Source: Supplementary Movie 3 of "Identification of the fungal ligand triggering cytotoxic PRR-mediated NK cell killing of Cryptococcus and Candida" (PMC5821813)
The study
The authors ask which fungal cell wall molecule is recognised by the NK cell receptor NKp30. They use YT cells, a human NK cell line, and polystyrene beads carrying purified fungal polysaccharides, and film how the cell's cytotoxic granules behave.

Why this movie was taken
It is one of a set in which YT cells meet beads with different coatings. Here the beads are conjugated with mannan, a comparison polysaccharide. Lysotracker Red labels the granules (acidic compartments). The paper says the cells used for granule imaging also carry MAP4-GFP, a microtubule marker; whether that channel is displayed here is not stated. Fluorescence is overlaid on a transmitted-light image. There is one panel, a small image centred in a black field. Stated interval 15 s, total 2 h 40 min, played at 20 frames/s (1 s of video = 5 min); about half of the file's frames are repeats. No clock is printed. Scale bar 30 µm.

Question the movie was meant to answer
How are the labelled granules distributed in a YT cell exposed to mannan-conjugated beads, and does their position relative to each other or to the beads change over time?

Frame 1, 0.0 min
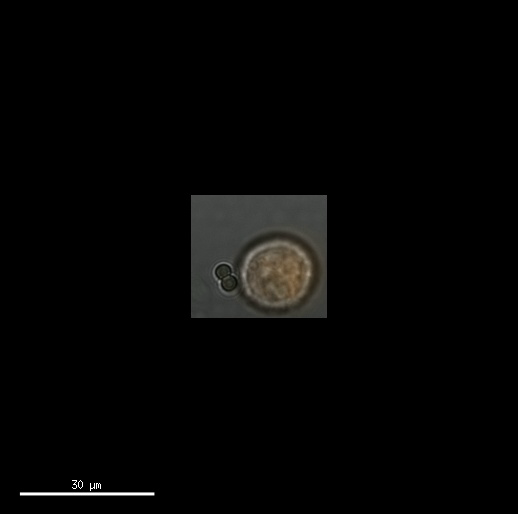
The YT cell is a human NK-like killer whose cytotoxic granules, acidic lysosome-related organelles loaded with perforin and granzymes, are its weapons. In NK cells generally, engaged activating receptors signal the granules to travel along microtubules toward the microtubule-organising centre (convergence). The centre and its granules then move to the contact site (polarisation), so that secretion is aimed at the target. The two steps are separable, and convergence alone does not mean the cell has committed to kill.

The beads reduce a fungus to one wall sugar, here mannan. The test is whether mannan alone can trigger either step, perhaps through NKp30.

At the start the cell looks uncommitted. It is round, about 15 µm across, with no visible protrusion or flattening toward the paired beads, each roughly 3.5 µm wide. The nearer bead lies beside the cell margin, but firm contact cannot be confirmed. Lysotracker signal is spread in patches through much of the cell body, with no single compact cluster. It is somewhat stronger on the side away from the beads, so the granules appear dispersed and not polarised toward them. Individual granules are not resolved, and out-of-focus signal could make them look more scattered. No distinct MAP4-GFP microtubule pattern is visible, so I cannot locate the organising centre.

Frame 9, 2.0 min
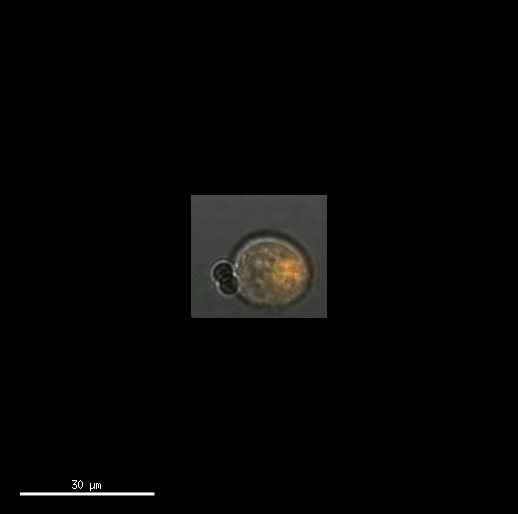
The YT cell has now come up against the mannan beads, but its granules sit on the opposite side. The beads hardly move, while the whole cell shifts toward them by about 1.5 to 2 µm and closes the gap, so its margin now abuts both beads. Active crawling, adhesive pull or passive drift could each do this, and touching does not show that a receptor is engaged.

The Lysotracker-positive granules form a loose, grainy group in the far half of the cell, roughly 10 µm or more from the contact. This pattern is already there at 0.8 min and changes little afterwards, even as contact tightens. Its abrupt appearance coincides with a focus change, so it probably does not record rapid convergence. My earlier description of dispersed granules was probably misled by defocus. A weaker signal on the group's inner side might be MAP4-GFP near the organising centre, but no microtubules are resolved. So far, nothing shows polarisation toward mannan.

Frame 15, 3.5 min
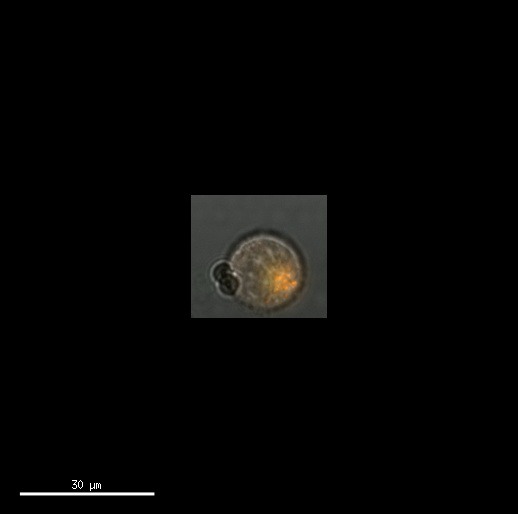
The YT cell presses more closely onto the mannan beads, yet its granules stay on the far side. Most of this happens after 2.8 min: the cell body moves about 1 µm further toward the nearly stationary beads, and its edge now partly overlaps them. This could be adhesion spreading or simply cell movement above or below the beads; engulfment cannot be claimed from one optical plane.

The Lysotracker-positive granules move as a group, about 2 µm sideways along the far half of the cell, and end slightly more compact. Their distance from the contact falls only about as much as the cell itself advances, to roughly 10 µm, so this is not polarisation. Rolling of the cell or a drifting organising centre could carry them together. Modest tightening is possible, but sharper focus could mimic it.

Faint streaks now fan from the weaker signal on the group's inner side. They are probably MAP4-GFP-marked microtubules, which strengthens the case that the organising centre lies beside the granules, away from the beads.

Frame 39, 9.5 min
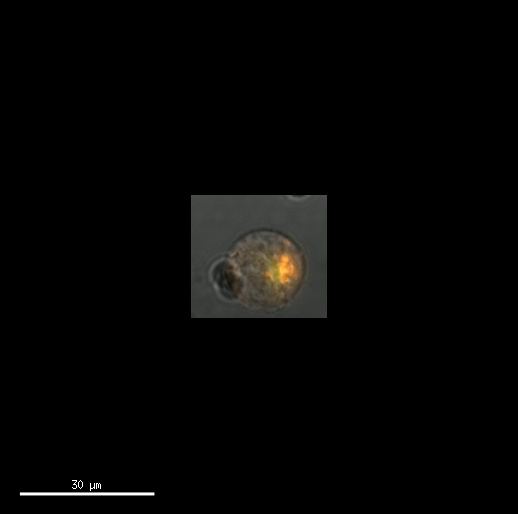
The YT cell keeps its granules away from the mannan beads, and they now appear grouped around the organising centre. By 8.5 min a clearer MAP4-GFP focus lies in the far half of the cell, with Lysotracker-positive granules mainly on its outer side and a few on its inner side. This supports the earlier placement of the organising centre and looks like at least partial convergence. The granules' fading between 4.5 and 8 min, with a short recovery at 6.5 min, and their brightening from 8.5 min follow focus changes, so I cannot say that they tightened now.

Relative to the cell, the group has shifted by only about 1.5 µm, mostly sideways, with the organising centre beside it, still about 10 µm from the contact. Cell rotation or movement of the organising centre could explain that; neither would amount to polarisation toward mannan.

The cell's edge overlaps the beads more by 9.5 min, but they are blurred too, so spreading over them remains uncertain. The contact persists without visibly drawing the granules in.

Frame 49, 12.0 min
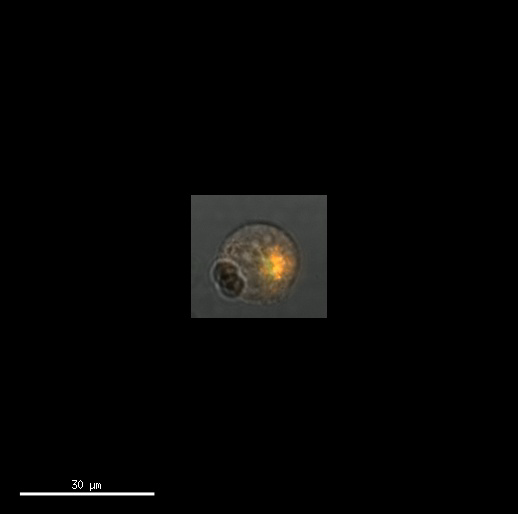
The YT cell advances further onto the mannan beads and carries its granules along, without sending them to the contact. Relative to the nearly stationary beads, the cell body moves about 2 µm, partly sideways and mostly toward them after 10.8 min. The beads now lie well inside the cell's outline, supporting the earlier impression of overlap. A spreading membrane or shallow cup could explain this, but so could the cell sitting above or below the beads.

The Lysotracker-positive granules remain beside the MAP4-GFP focus, mostly on its far side. They look looser at 10.8 min and more compact at 12.0 min, within the range that focus changes could produce, so they remain loosely converged. Their centre is now roughly 8 µm from the contact, down from about 10 µm, but it shifts less than 1 µm relative to the cell. Whole-cell movement therefore accounts for most of the approach, and organising-centre polarisation is still not evident.

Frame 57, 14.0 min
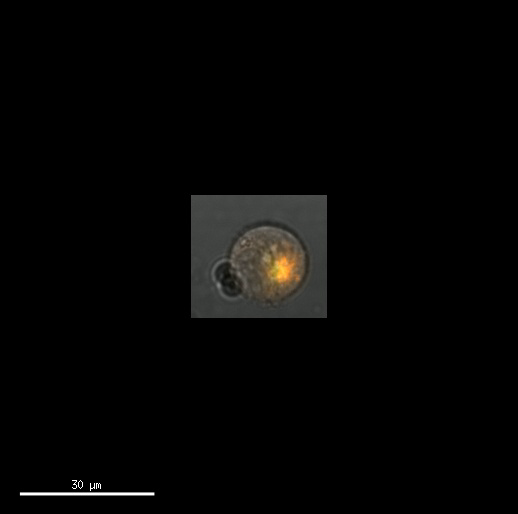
The YT cell partly backs off the mannan beads, carrying its granules and organising centre with it, so the earlier advance was not a lasting commitment. Most of the retreat, about 1.5 to 2 µm, happens before 12.8 min. The cell then slides mainly sideways along the beads, which barely move. Its margin still overlaps them, but less than before. Such quick reversal makes the shallow cup I suggested less likely; the cell more probably rocked over or under the beads, either loosely attached or merely touching them.

The Lysotracker-positive granules stay in the far half, and their distance from the contact rises again, to roughly 9 to 10 µm. They remain against the MAP4-GFP focus and form a somewhat rounder, denser group by 14.0 min, with a few left near the far edge. Slight further convergence or rotation into focus could explain this. Convergence without polarisation remains the best reading, and its link to mannan is unproven because the grouping was already present early on.

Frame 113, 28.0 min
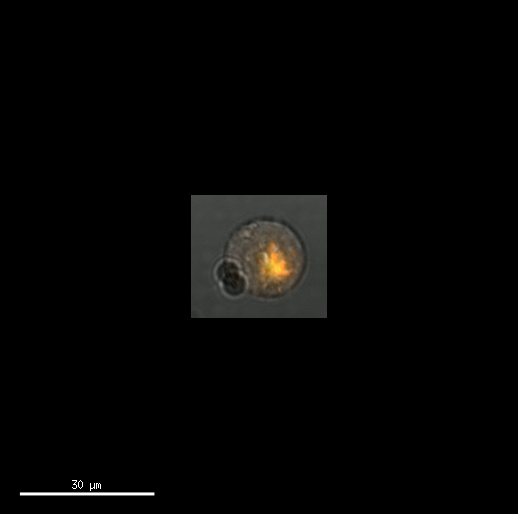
The YT cell stays in contact with the mannan beads for another 14 minutes, and its granules gather more closely around the organising centre without being sent to the contact. Around 21 to 23 min the MAP4-GFP focus is sharp and Lysotracker-positive granules spread around it, mostly on its far side. By 28.0 min the two signals largely overlap. This strengthens the case for convergence, although rotation of the cell could superimpose them too. The group is still irregular, with short arms and outlying granules.

The granules end about 2 µm nearer the beads. Roughly half of this comes from the cell shifting; the rest is about 1 µm of inward movement, nearly all in the last two minutes. A smaller inward drift up to about 17.5 min had been lost again by 20.5 min. So late a shift, with granules and focus moving together, suits rotation or a wandering organising centre better than a steady response to contact. The granules remain in the far half, about 8 µm from the contact, so this is not clear polarisation.

The bead pair stays at the margin while another bead-like particle passes through the field, so the pair is probably attached to the cell or substrate. Lasting contact alone does not establish mannan signalling.

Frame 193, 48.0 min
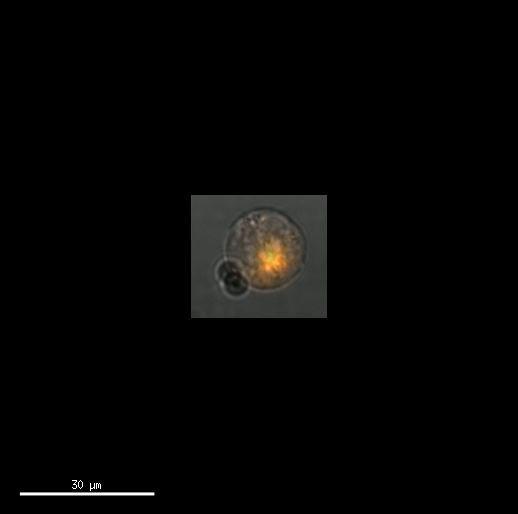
The YT cell now arranges its granules more evenly around the organising centre, while that centre makes no sustained move toward the mannan beads. Lysotracker-positive granules start mostly to one side of the MAP4-GFP focus, extend in uneven arms through 38 min, and by 48 min nearly ring it, with faint radial streaks that are probably microtubules. This strengthens the case for convergence, probably by transport toward microtubule minus ends, but rotation to a view along the aster's axis could also produce the ring. The group spans roughly 5 µm and is not clearly tighter.

The cell rocks back and forth and ends about 2 µm sideways along the stationary beads. The granules lag, so they now lie near the cell's midline, off to one side; "far half" no longer fits. Their distance from the contact fluctuates, ending less than 1 µm shorter, at about 7 µm. That is too little to call polarisation, so convergence and polarisation remain uncoupled here.

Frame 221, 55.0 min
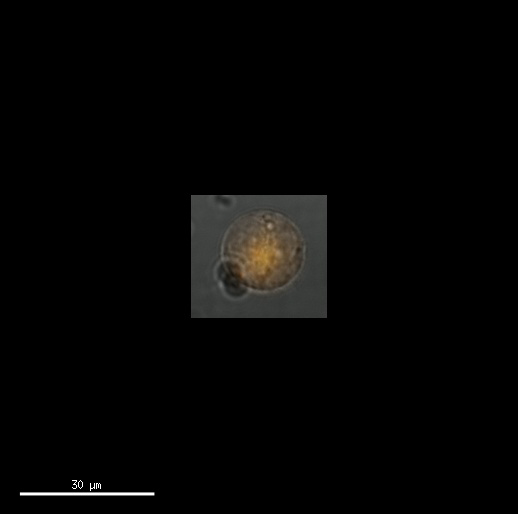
The YT cell appears to roll against the mannan beads, carrying its organising centre and granules slightly closer rather than polarising them. After about 51.5 min, vesicle-like structures along the margins farther from the beads shift in the same rotational sense, while the granule group moves about 2 µm toward the bead side. Together with a small cell shift, rotation can account for most of this. The group now lies near the cell's middle, roughly 6 µm from the contact.

The Lysotracker-positive granules fade from a distinct ring into a grainier, wider halo around the MAP4-GFP focus. Partial dispersal is possible, but tilting out of focus is more likely because the beads blur too; no release can be inferred. A few faint Lysotracker spots appear beside the beads from 53.8 min, too few to show directed delivery.

The cell overlaps the stationary beads more, again without proof of engulfment. Rolling also strengthens the view that the earlier ring was partly a change in viewing angle.

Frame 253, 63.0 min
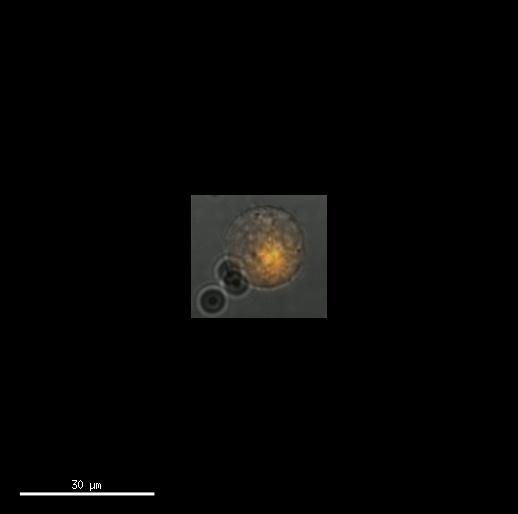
The YT cell carries its organising centre about 1.5 to 2 µm away from the mannan beads, undoing the slight approach seen earlier. The cell itself backs off by less than 1 µm, while the granules move gradually inside it toward a spot at the opposite margin that stays nearly fixed. In-plane rolling therefore explains this less well; out-of-plane tilt or a wandering organising centre is more likely.

From about 60 min the Lysotracker signal brightens, probably partly from refocusing. Granules surround the MAP4-GFP focus, with many fanning toward the margin beside the beads but not toward the beads themselves. They remain loosely converged and are not polarised. The refocusing also supports tilt over dispersal for the earlier halo.

Free beads come and go, some touching the pair briefly, while the pair stays put, consistent with attachment. Fine projections, probably filopodia or retraction fibres, fringe parts of the cell margin at 60 min, so the cell surface stays active without any matching granule response. The cell is about 18 µm across in this plane.

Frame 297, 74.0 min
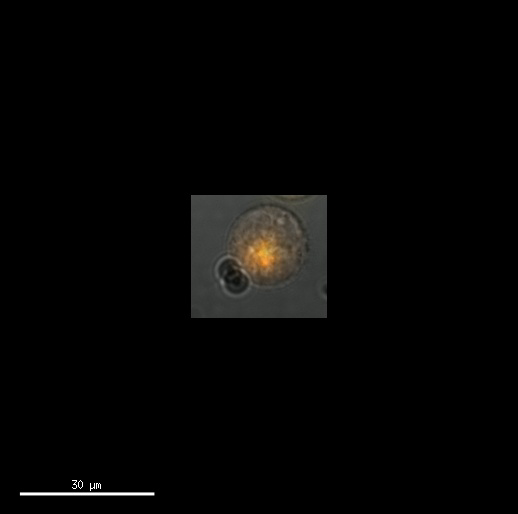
The YT cell brings its organising centre and granules about 1 µm nearer the mannan beads, but too briefly to establish polarisation. The MAP4-GFP focus and surrounding Lysotracker-positive granules stay nearly in place until 68.5 min, move toward the bead side by 70.2 min, return by 72.2 min, then approach again by 74.0 min. The first approach partly follows the whole cell. In the last one the granules shift about 2 µm inside the cell, mostly sideways, while the cell itself eases slightly off the beads. A wandering organising centre or cell rotation could each do this; directed polarisation should persist.

The granules end brighter and apparently more compact around the focus, with faint radial arms, at roughly 5 to 6 µm from the contact. Refocusing may exaggerate the tightening, but their continued association with the focus supports convergence. Another body, probably a second cell, sits beside the margin away from the beads from 64.8 min, and the granules do not turn toward it.

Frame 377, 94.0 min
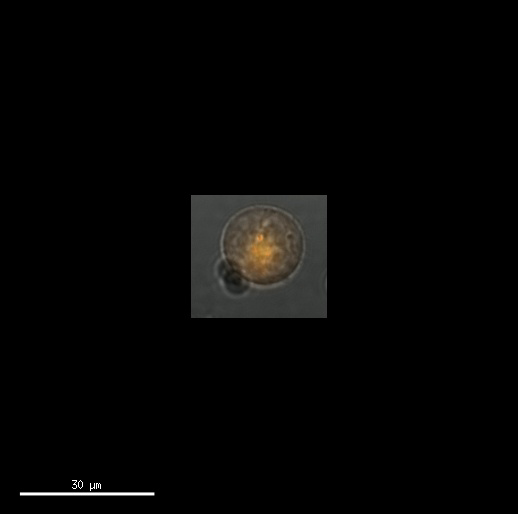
The YT cell brings its whole granule group closer to the mannan beads than at any earlier time, but holds it there for only about five minutes. From 74.5 to 79 min the main Lysotracker-positive group lies about 5 µm from the contact, and at 77.2 min its leading part reaches within roughly 3 to 4 µm. The MAP4-GFP focus comes part of the way, to about 6 µm, and trails the granules by about 1 µm. The beads stay similarly sharp, so defocus alone does not explain this. It resembles a partial, reversible polarisation, although cell rotation could carry the aster the same way and kinesin-driven runs could put granules ahead of it.

Committed polarisation should hold; instead granules and focus draw back by 81 min, and by 84.0 min the granules again surround the focus. A smaller approach at 86 to 87 min also reverses, and the group leans away from the beads at 89 to 90 min. By 94.0 min the cell overlaps the nearly stationary beads a little more, with the main group about 6 µm from the contact. It looks looser, and from 92 min one distinct Lysotracker spot, perhaps a larger acidic vesicle, lies about 3 µm from the centre on the side away from the beads. The focal plane has changed, so dispersal is uncertain. Convergence remains loose and uncommitted.

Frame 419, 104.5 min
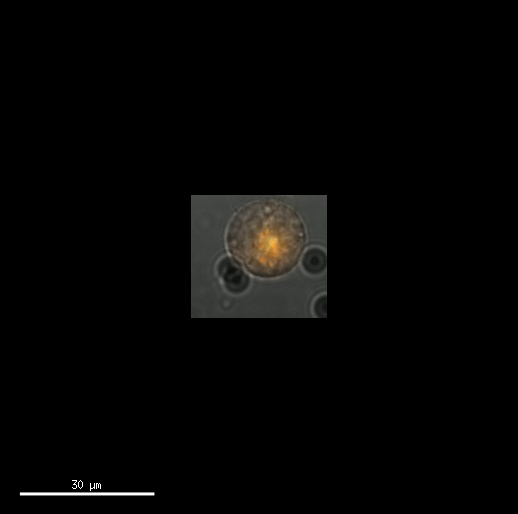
The YT cell eases back from the mannan beads, and its granules stay gathered around the organising centre instead of moving to the contact. The cell withdraws gradually by about 1.5 to 2 µm while the beads hardly move, so overlap shrinks but contact persists. The organising centre also shifts about 1 µm within the cell, away from the beads, leaving the main group roughly 8 µm from the contact.

From 97.5 min the Lysotracker-positive granules look brighter and sharper. At 99.2 min most form a dense, lopsided group on the side away from the beads, with one small cluster left nearer them. By 104.5 min the granules surround a star-like MAP4-GFP focus again, with arms along probable microtubules. Their looseness at 94 min was therefore probably mostly defocus, and the separate acidic spot is no longer distinct.

A free bead reaches the opposite margin only at the end, after the granules had shifted, so it did not draw them there. Convergence persists without stable polarisation.

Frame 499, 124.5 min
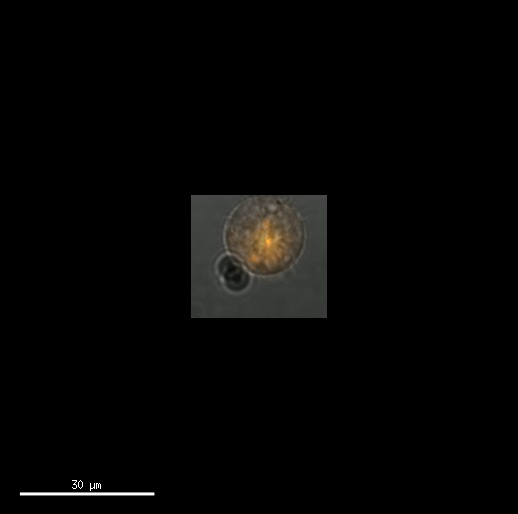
The YT cell keeps its granules organised on the microtubule aster and sends only a minority toward the mannan beads. The MAP4-GFP focus wanders by about 2 µm, seeming nearer the beads while the image is blurred at 107 to 112 min and farther again at 114 min. It ends roughly 7.5 to 8 µm from the contact, so the organising centre has not polarised.

By 124.5 min the aster shows its clearest radial streaks. A small bright core now carries Lysotracker signal as well, so some granules probably sit right at the centre, or above or below it. Others form a column on the side away from the beads, and a small cluster lies about 3 µm from the contact. A similar cluster was visible at 114.5 min but indistinct at 117.8 min. Granules moving outward along microtubules could explain it, as could changing focus; either way, this is not bulk delivery. The weaker, diffuse signal at 107.8 to 111.2 min coincides with blurred beads, so it does not show dispersal.

The free bead at the opposite margin leaves by 107.8 min, while the pair stays in contact. Convergence therefore remains partial and uncoupled from polarisation.

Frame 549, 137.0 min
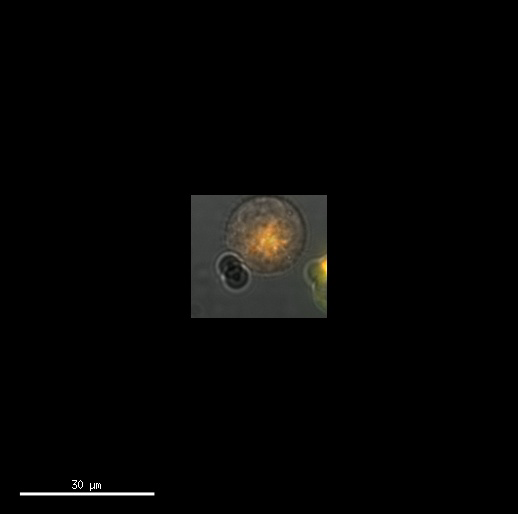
The YT cell draws the granules that had strayed toward the mannan beads back into the group around its organising centre, and the whole aster then moves away from the beads. The small cluster near the contact merges with the main group by 126.5 min and is gone by 128.8 min, so that excursion was not delivery. Between 126.5 and 129 min, with little change in focus, the granules and MAP4-GFP focus together withdraw by about 2 µm; roughly 1 µm of this is the whole cell backing off. Rotation or a wandering organising centre could supply the rest.

At 130.0 min the cell margin briefly bulges and flattens on the side away from the beads, then rounds up within about 1.5 min. Just after this, another cell comes into view on that side. It is brighter in the MAP4-GFP channel and carries rounded lobes that change shape, so it is probably a blebbing, perhaps dying, YT cell. It may have pushed the margin, but I see no contact, and the granules do not turn toward it.

The granules form a loose column and fade by 135.0 min as the image blurs, so real loosening cannot be claimed. At 137.0 min, after refocusing, Lysotracker-positive granules again crowd around the MAP4-GFP focus, about 8 µm from the contact. Convergence persists without polarisation.

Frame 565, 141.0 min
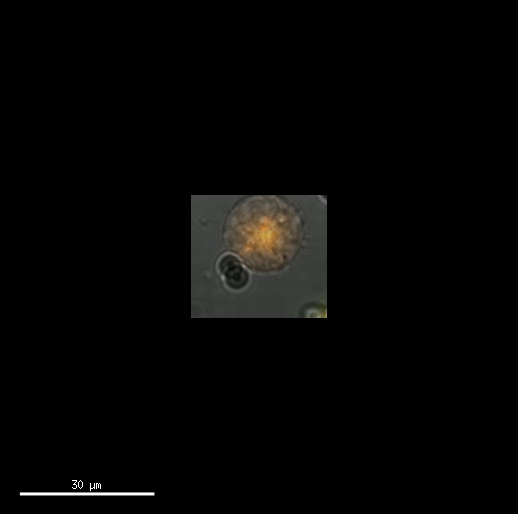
The YT cell again sends a few granules toward the mannan beads while its organising centre stays back. A small Lysotracker-positive cluster stands out from the main group at 137.5 to 138 min, about 4 µm from the contact, and becomes faint at 138.5 to 139 min. By 139.8 min a short streak points along the aster's radius, its tip roughly 1 to 2 µm from the beads, the closest approach so far. It is faint again at 140.5 min, and by 141.0 min a rounder cluster lies about 3 µm away. The beads stay sharp throughout, and the radial shape suits kinesin-driven movement along microtubules. Because the signal fades in between, however, I cannot be sure that it is one cluster rather than several, or granules moving in and out of the focal plane. No lasting accumulation or visible discharge follows.

The MAP4-GFP focus, still surrounded by most granules, moves about 1.5 µm, largely sideways, and ends roughly 8 µm from the contact. This remains convergence without polarisation.

Fine projections, probably filopodia or retraction fibres, again fringe the margin away from the beads at 141.0 min. The neighbouring cell moves largely out of view without drawing the granules.

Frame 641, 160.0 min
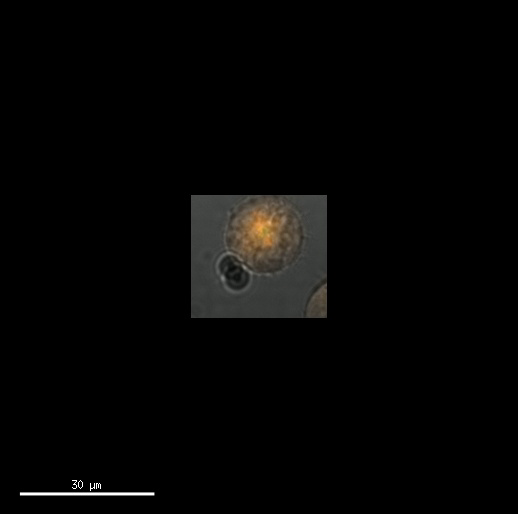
The YT cell ends the movie still touching the mannan beads, with its granules grouped around an organising centre that never settled at the contact. The cluster that had strayed toward the beads rejoins the main group by 144.2 min. From 149.5 to 151.5 min, granules spread toward the bead side again, to about 2 to 3 µm from the contact, and the MAP4-GFP focus follows by about 1 µm. Both draw back by 152.5 min, before the signal dims most with the focus change around 153 min, so the return is probably real, whether by transport or tilt. A few granules reach toward the beads once more at 158.5 min and are not distinct at 160.0 min. By then most Lysotracker-positive granules surround the focus, mainly on its side away from the beads, about 9 µm from the contact.

Neighbouring cells pass without visible contact or a granule response. Loose convergence with brief outward excursions, probably motor-driven, fits the whole recording. Because grouping appeared early, mannan cannot be credited with it. Contact lasting over 2.5 hours produced no sustained polarisation or visible discharge, although one cell cannot rule out mannan recognition by NKp30.

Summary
NK cells generally kill in steps: activating receptors draw lytic granules along microtubules to the organising centre (convergence), then the centre and its granules move to the contact (polarisation) for aimed secretion. This YT cell met a mannan-bead pair within about 2 min and stayed beside it to 160 min, rocking on and off it (advance by 12 min, retreat by 14 min). Lysotracker-positive granules were already loosely grouped away from the beads at 0.8 min; the scattered signal at 0 min was probably defocus. From 8.5 min they lay beside a focus, probably MAP4-GFP at the organising centre, and by 48 min nearly ringed it. Compactness then fluctuated with focus, tilt and perhaps real loosening. The centre drifted from the far half to near the cell's middle by about 50 min, then wandered. It came within roughly 6 µm of the contact at 55 min and again at 75 to 79 min, when the main granule group was nearest (about 5 µm), and was 8 to 9 µm away at 104.5 and 160 min. No approach lasted. A few granules also strayed toward the beads and back, notably around 140 min, probably driven by motors. No discharge was visible, though these labels would not report secretion directly.

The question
The granules lie in a loose, changing group around the presumed organising centre and do not gather stably at the mannan beads. Grouping beside the centre is visible at 12 min and around it at 104.5 and 160 min. The nearest approach of the whole group, at 75 to 79 min, lasts about five minutes and is only partly followed by the centre; small clusters come closest at about 140 min, then retreat. In the study's companion β-1,3-glucan movie, by contrast, the granules tighten and shift to the bead side by about 50 min and remain there to the end at nearly 2 h; with unconjugated beads they stay widely scattered for most of the recording. The mannan cell therefore shows grouping without lasting polarisation. The movie answers the position relative to the beads fairly clearly. It answers granule clustering only partly: individual granules are unresolved, focus changes, and the 0 min baseline is blurred. One cell per coating cannot show whether mannan engages NKp30 or caused the grouping.

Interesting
1. Granules group near the organising centre almost from the start, unlike in the unconjugated-bead movie. In NK cells, adhesion through LFA-1 or high-dose IL-2 can drive convergence, and it also occurs at inhibitory synapses (PMC9088006). Grouping here may thus reflect cell state or contact made before filming rather than mannan. I am fairly sure of the grouping, unsure of the cause. Three-dimensional imaging of granule-to-centre distance before contact, in many cells with each bead type, would test this.

2. The cell seems to make two kinds of excursion: small granule clusters move toward the beads while the centre stays back (about 124 and 140 min), and the whole aster moves part of the way, then returns (75 to 79 and 150 min). They could be probing by kinesin-driven transport and unstable, aborted polarisation, or simply rotation. I am moderately confident of the excursions, less so of their mechanism or bias toward the beads. Fast volumetric tracking, kinesin-1 or dynein inhibition and a surface degranulation reporter such as CD107a-pHluorin would help.

3. The cell stays beside the beads for over 2.5 hours yet keeps rocking, with fine projections on its margin repeatedly from about 46 min onward. Weak adhesion may be uncoupled from granule polarisation, or the beads may simply be stuck to the substrate. I am unsure which. Pulling beads with optical tweezers, with NKp30 or integrins blocked, and imaging actin at the contact could distinguish these.

